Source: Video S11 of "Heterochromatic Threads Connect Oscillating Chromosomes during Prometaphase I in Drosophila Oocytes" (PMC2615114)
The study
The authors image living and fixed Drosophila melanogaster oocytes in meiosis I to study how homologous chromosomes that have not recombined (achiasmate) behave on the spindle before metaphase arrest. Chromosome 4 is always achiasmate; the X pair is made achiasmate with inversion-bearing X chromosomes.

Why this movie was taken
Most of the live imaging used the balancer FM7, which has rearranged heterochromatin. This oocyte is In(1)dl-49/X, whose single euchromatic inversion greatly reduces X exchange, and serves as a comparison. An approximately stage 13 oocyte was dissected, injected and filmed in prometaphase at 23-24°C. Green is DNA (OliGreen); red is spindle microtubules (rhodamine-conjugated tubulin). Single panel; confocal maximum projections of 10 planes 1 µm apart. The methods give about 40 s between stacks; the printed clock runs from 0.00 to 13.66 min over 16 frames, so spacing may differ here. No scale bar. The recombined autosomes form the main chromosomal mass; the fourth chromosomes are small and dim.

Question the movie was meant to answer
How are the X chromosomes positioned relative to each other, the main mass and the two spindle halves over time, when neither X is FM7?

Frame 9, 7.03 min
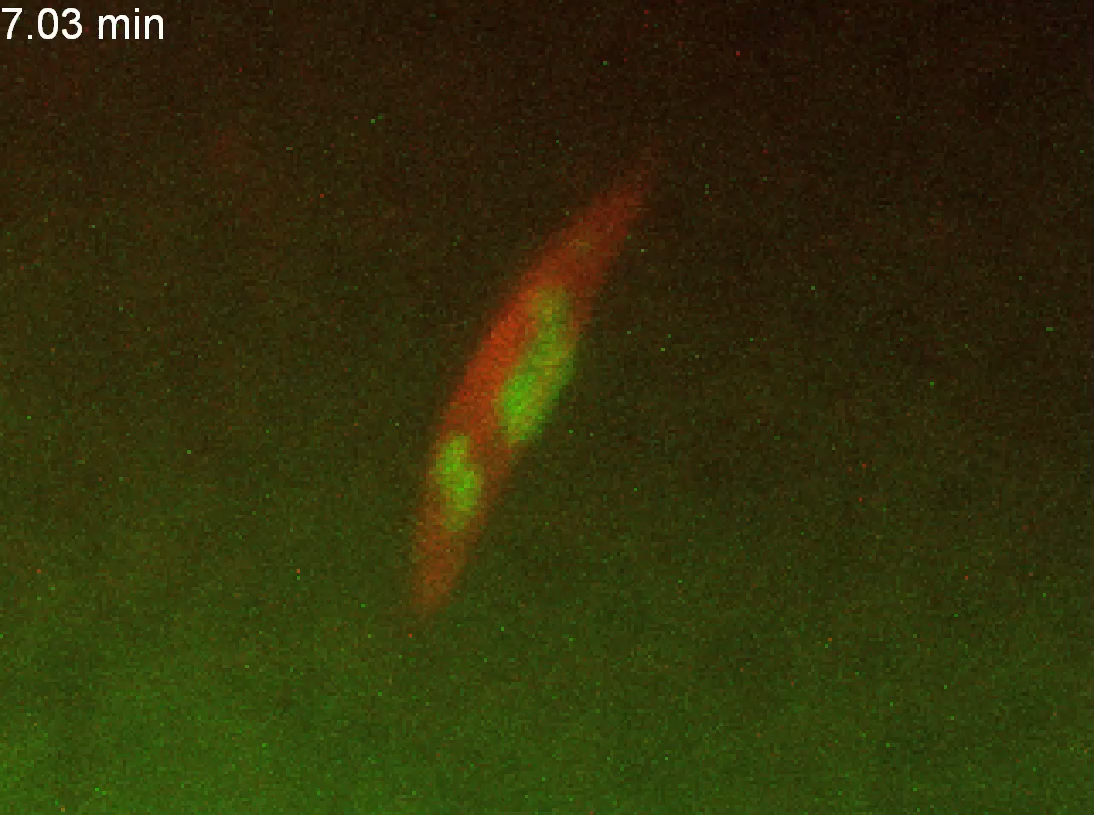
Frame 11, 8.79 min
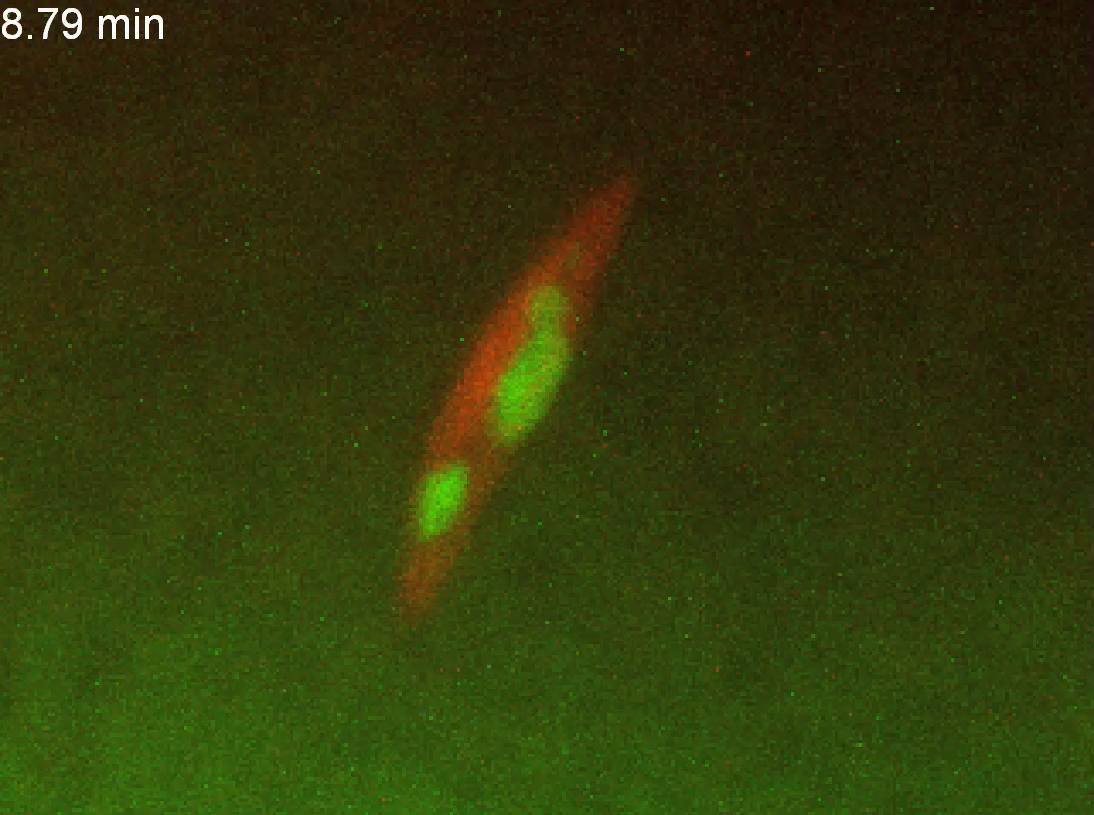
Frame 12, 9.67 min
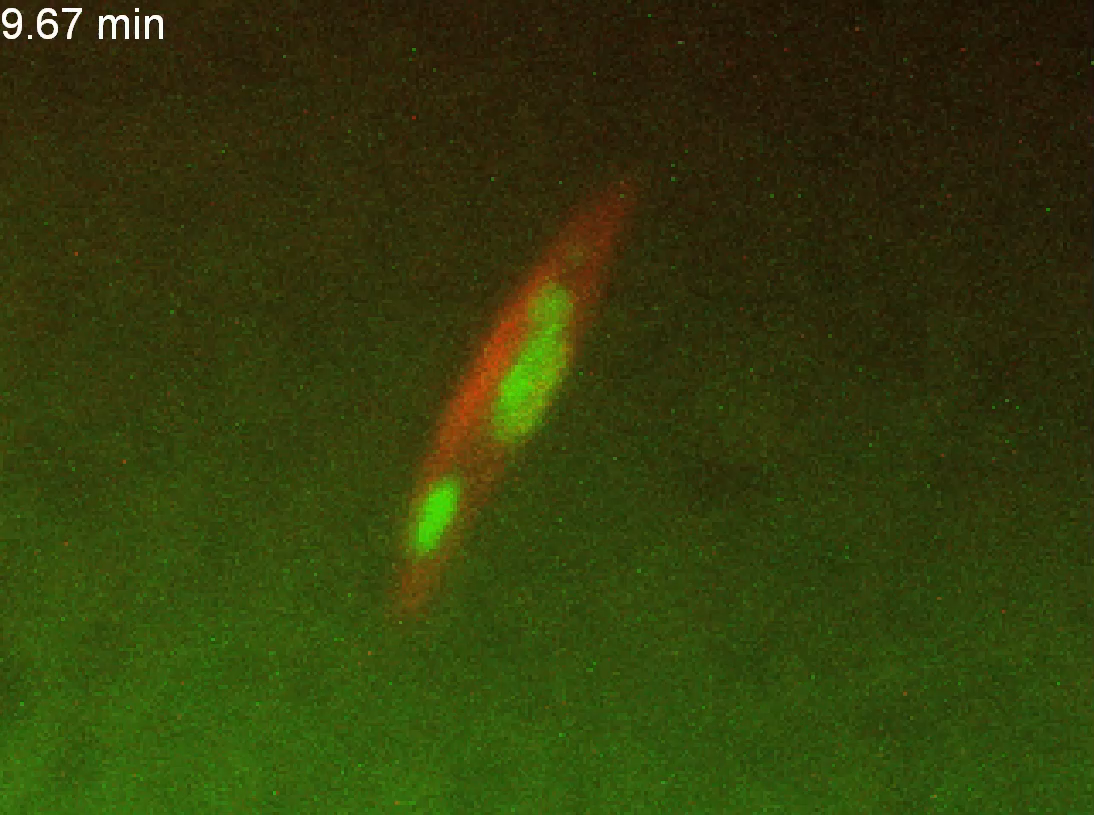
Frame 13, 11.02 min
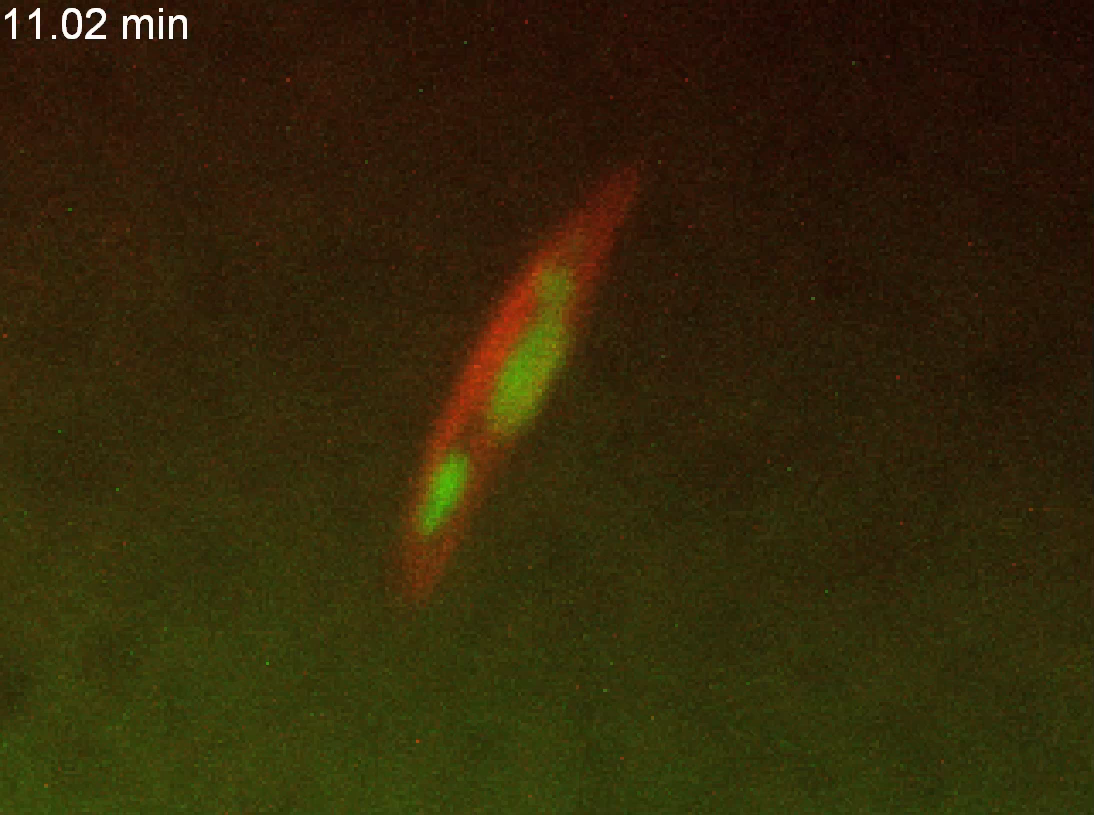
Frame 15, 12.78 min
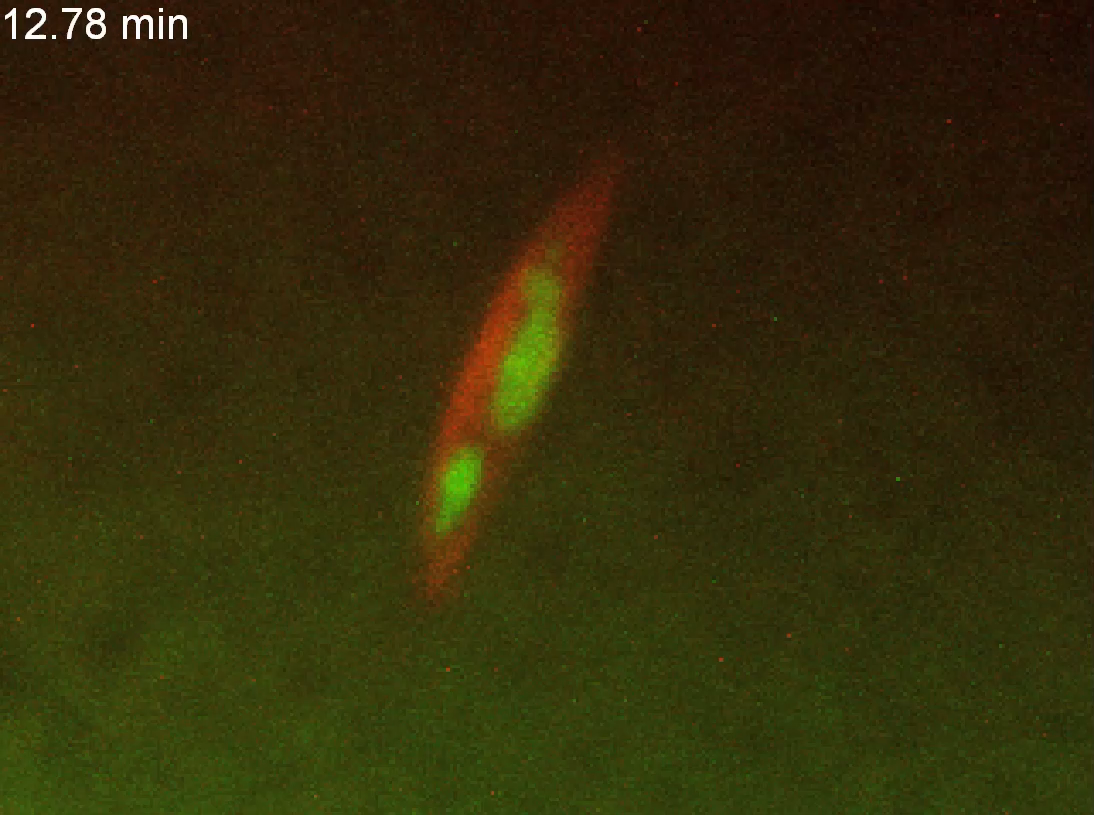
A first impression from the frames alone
After contact, the two probable Xs compact into one body that moves poleward, reverses and stalls as a unit. Seen: two lobes touch at frame 8, the notch is gone by frame 11, and the body moves away from the autosomes to frame 12, partly returns, then nearly holds its place. It never splits again. Inference: this could be re-association of separated homologs, with both kinetochores facing the same pole. Re-pairing inside an already bipolar spindle would suggest a second chance to co-orient, not just a loss of earlier pairing. Overlap in depth could look the same, and the reversal spans a longer frame interval with a change in brightness.

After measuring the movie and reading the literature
Reunited X chromosomes move as one body
In one fly egg cell, two X chromosomes that had not recombined meet in one half of the division spindle, merge into one visible body and shift out and partly back together; the source paper already describes such reunions and joint movements.

Chromosomes that have not recombined lack a crossover to hold them to their partner. Here the X pair is in that state. The first reader reported that the two Xs meet, become one body, move poleward, reverse and stall, and suggested re-pairing with a second chance to orient. The last idea cannot be tested here: there is no X label, depth data or kinetochore marker, and filming stops before any split.

The movement is confirmed in the only dl-49/X oocyte available. The lobes touch by frames 7-8 and the notch is gone by frames 10-11. The joined body goes from 120 to 175 pixels from the main mass, then back to 145. Its distance to the near pole falls from 135 to 96 and rises to 111, so it moves on the spindle. Its DNA share, 0.25-0.29, is about twice the 0.12 of the single X.

Four measurements weaken the first account. The shortening is not lasting: 110, 73, then 95 pixels. The stall is incomplete, since the gap to the main mass still narrows. More than half of the return falls across a longer, dimmer interval between frames 12 and 13. And the late body is hardly wider than one X though about 1.5 times longer, so the Xs partly overlap in projection and physical contact is not proven.

Among four independent movies, all FM7/X, three show a joined X body moving as a unit. In S7 it keeps 102-120 pixels from the autosomes for about ten minutes, then joins their row. In S5 it moves out from 98 to 122 pixels and returns. In S4 the Xs join and return. S9 speaks against a fixed bond: the authors describe that pair as dissociating, and my tracking could not settle it.

The paper already reports the finding. It says that in Video S11 one X crosses and associates with its homolog. In FM7/X oocytes with both Xs on one side, the pair returned together in 10 of 16, stayed in 4 and dissociated in 2. It proposes repeated attachment cycles until orientation is stable (Figs 3, 4, 9). A later paper calls this a separate-and-rejoin cycle that establishes co-orientation.

Seen: joining in projection, doubled DNA, joint movement. Untested: physical linkage, shared kinetochore direction and any corrective role. What remains new is one measured path in one oocyte, of low interest.

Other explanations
1. Overlap in depth without a physical link: about 15%. For: 2D maximum projection; late body one chromosome wide with a brighter peak. Against: the body is about 1.5 times longer than one X, not fully stacked, and the two stay together 7.5 min.
2. Lobe identity wrong (a fourth chromosome or autosome arm): under 5%. For: no X label. Against: DNA share of one then two Xs; the fourths are small and dim.
Separate question, the reversal:
3. Mostly due to the acquisition jump between frames 12 and 13: about 20%. For: over half of the return falls there. Against: return continues in frame 14, spindle length is stable, pole distance agrees.
4. Autosome shape change mimics the movement: under 5%. Against: pole distance shows the same out-and-back course.
Separate question, the shape:
5. Lasting chromatin compaction: about 5%. Against: length and area mostly recover.

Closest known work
PMC2615114 (opened), the source paper: same event in the same movie and same re-orientation idea; it gives no trajectory for the joined body.
PMC2631148 (opened): perspective on it, says same-side homologs can move in unison as if locked.
PMC4321026 (opened, passages): describes the separate-and-rejoin cycle that establishes co-orientation and transient join-and-reorient figures, in fixed oocytes with compound chromosomes.
PMC4207608 (opened, passages): resolving heterochromatic threads; related mechanism only.
PMC2781170 (abstract opening only): yeast non-exchange chromosomes and centromere pairing.
Left as new: only the measured out-then-partly-back path in one oocyte.

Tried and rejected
Lasting compaction and the jump as sole cause of the reversal were rejected. S12 as a repeat was rejected. Tracking in S9 first failed at the oocyte edge; a cropped rerun separated bodies, but their identities and DNA shares were unstable and drift cut the crop, so it is not counted either way. S4 tracking after frame 8 was not used because bodies merged. S4 frames 6-8 (158, 180, 148) look like an out-and-back move but merging makes them untrustworthy. The DNA share in S7 depends on the threshold (0.22-0.24 against 0.17-0.23).

